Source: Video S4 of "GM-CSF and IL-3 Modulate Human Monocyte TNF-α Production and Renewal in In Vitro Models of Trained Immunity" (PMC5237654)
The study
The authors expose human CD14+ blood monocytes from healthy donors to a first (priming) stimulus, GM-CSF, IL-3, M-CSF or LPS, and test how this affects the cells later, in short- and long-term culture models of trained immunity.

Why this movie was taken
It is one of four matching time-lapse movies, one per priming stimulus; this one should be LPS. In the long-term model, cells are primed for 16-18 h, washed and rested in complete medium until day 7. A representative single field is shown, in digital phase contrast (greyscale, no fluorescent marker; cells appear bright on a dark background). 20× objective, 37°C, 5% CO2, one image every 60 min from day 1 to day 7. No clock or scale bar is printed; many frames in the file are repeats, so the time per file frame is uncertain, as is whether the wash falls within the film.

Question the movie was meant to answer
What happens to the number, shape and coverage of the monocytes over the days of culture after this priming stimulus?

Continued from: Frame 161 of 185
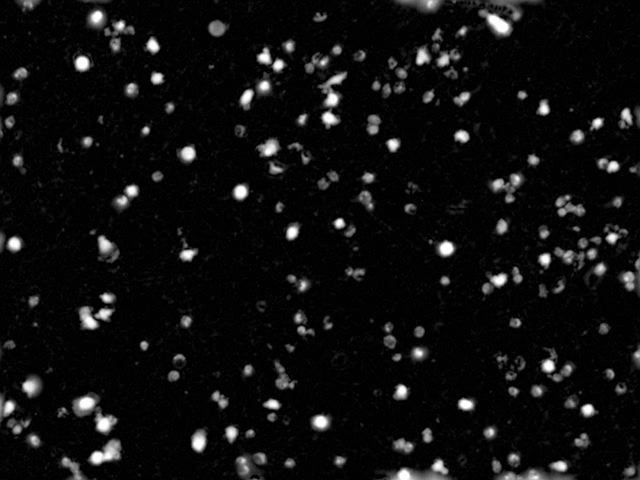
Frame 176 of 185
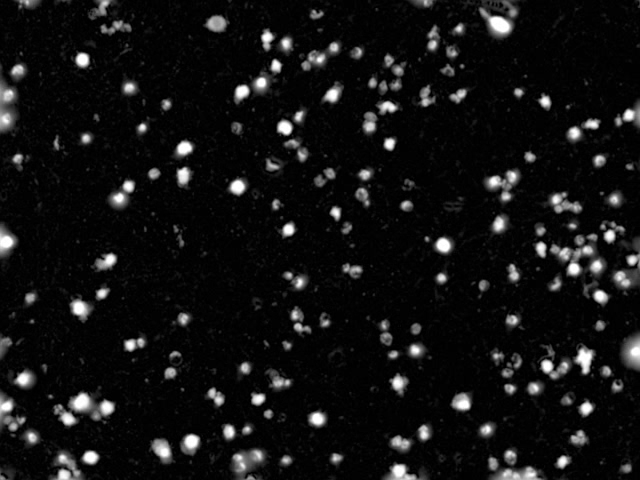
Crawling has become a minority activity: only about 32 to 40 bright cells change place between images here, and far more of the bright area stays put from one image to the next. Meanwhile the stationary bodies brighten together, by about a quarter, and many gain soft halos, while a fixed mark on the surface does not change. A slow focus shift fits this field-wide change best, although swelling of the bodies cannot be excluded, so it should not be read as recovery of dead-looking cells.

The cells that still move leave most of what they touch. At left, the ragged cell has departed, leaving dim fragments, and a bright cell near the upper-left corner has exposed a persistent dim group. Right of centre, a ragged monocyte moved briefly onto a grainy remnant and then left it recognisable. The hooked remnant keeps its shape after its bright neighbour rounded up and moved off. At lower left, by contrast, the large rimmed cell has stayed on the site of the ring-like body, which has not reappeared.

Above centre, a cell at the site of the elongated body broadened with uneven processes, then became compact and has since lengthened slightly. The left-hand cluster has separated. Survivors are large but mostly compact, and coverage remains low.

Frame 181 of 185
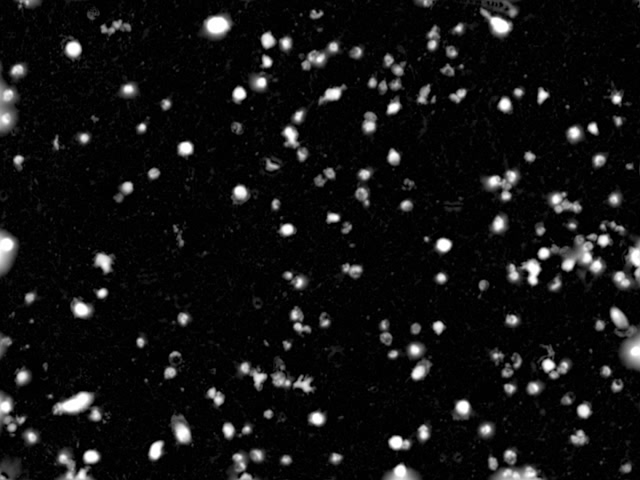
The few monocytes still moving switch between compact and polarised shapes, and several are now stretched, but only about 32 bright cells change place. At lower left, a thick elongated cell lies where two rounded ones had been. One probably extended while the other moved off, though overlap is possible and fusion can't be inferred. Near the right edge, a smooth oval cell has appeared beside a curled, dim remnant, and near the top a large bright cell now covers a smooth grey disc that had lain bare.

Live cells continue to leave dead-looking neighbours behind: departures at left expose dim bodies, and at lower right a large ragged cell has gone while the filamentous remnant persists. In the dense right-hand group, bright cells have regrouped around a hazy area and a branched remnant has faded, by masking, displacement or partial uptake.

A bright cell in the lower right now has a thin grey skirt on one side, perhaps a lamella or overlapped material. The moving cells are clearly larger than those at the start, although the stationary bodies also look brighter, which exaggerates the difference. Growth of a dwindling subset, without a spread macrophage layer, remains the best reading, and coverage is still low.

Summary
Monocytes cultured without a survival signal die by rapid spontaneous apoptosis, which M-CSF almost completely prevents (PMC6284042). In other work, CD14 passes LPS to TLR4–MD-2 to drive cytokine release (PMC4293489). An overnight LPS pulse did not itself change apoptosis in one study, but made monocytes more sensitive to a later death stimulus (PMC5228056). The file holds 37 distinct images, each repeated about five times. If they span days 1–7 evenly, which is uncertain, they are 4 h apart, and frames 70, 101, 131 and 181 fall near days 3.3, 4.3, 5.3 and 7.0.

From the start the field holds crawling, bright monocytes and about 140 stationary bodies, mostly dim and often ring-like, probably dying or dead. The crawling cells polarise, retract and form short-lived clumps, such as the one that was tight at frame 75 and open at 81. They dwindle from about 70–78 at frames 20–55 to about 60 at 81–111, 45–50 at 131–146 and 32 at 181. The stationary bodies remain about 130.

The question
Coverage stays near a tenth of the surface (12% at frame 1, about 9.5% at 131, 13% at 181). The late rise is not clear growth, because stationary bodies brighten together after about frame 145, probably from a focus shift. Number falls among live-looking cells, to roughly half. Shape stays mostly compact: the outline of crawling cells grew by about a third to two thirds, depending on how it is drawn, before that brightening, and a few gained thin margins, but no spread layer formed.

The three matching movies, presumably GM-CSF, IL-3 and M-CSF by caption order, differ sharply. In two, coverage rises from 13% to about 50% and moving cells about double. In the third it rises from 8% to 15%, with many large, flat cells with ruffled margins. This priming therefore looks much poorer at sustaining and spreading monocytes, but there is one field each, no unprimed control, and the treatment labels are inferred.

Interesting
1. Dead-looking bodies persist. Of 89 dim bodies established by frame 35, 66 are still there at 176. In the third movie none of 18 remain, and few of the 6–7 in the others. Most contacts end without uptake, but at frames 70–81 a curved strand and most of a two-lobed remnant vanished where cells had covered them. Weak clearance or missing "eat-me" signals could explain the persistence, though some dim cells in the other movies may simply have been alive. Annexin V, a death dye and pHrodo-labelled corpses would test it.

2. Moving cells are lost without a matching gain in attached bodies. Detachment or exit is more likely than death in place, which one cell did show between frames 30 and 35. My confidence in the decline is good, in its cause low. Counting floating cells and tracking a larger field with a death dye would separate these.

3. Survivors enlarge without much flattening. Growth in outline precedes the late brightening, so I think it is real, though smaller than in the other movies. Dry-mass tracking with macrophage markers such as CD206 would show whether a subset is differentiating.

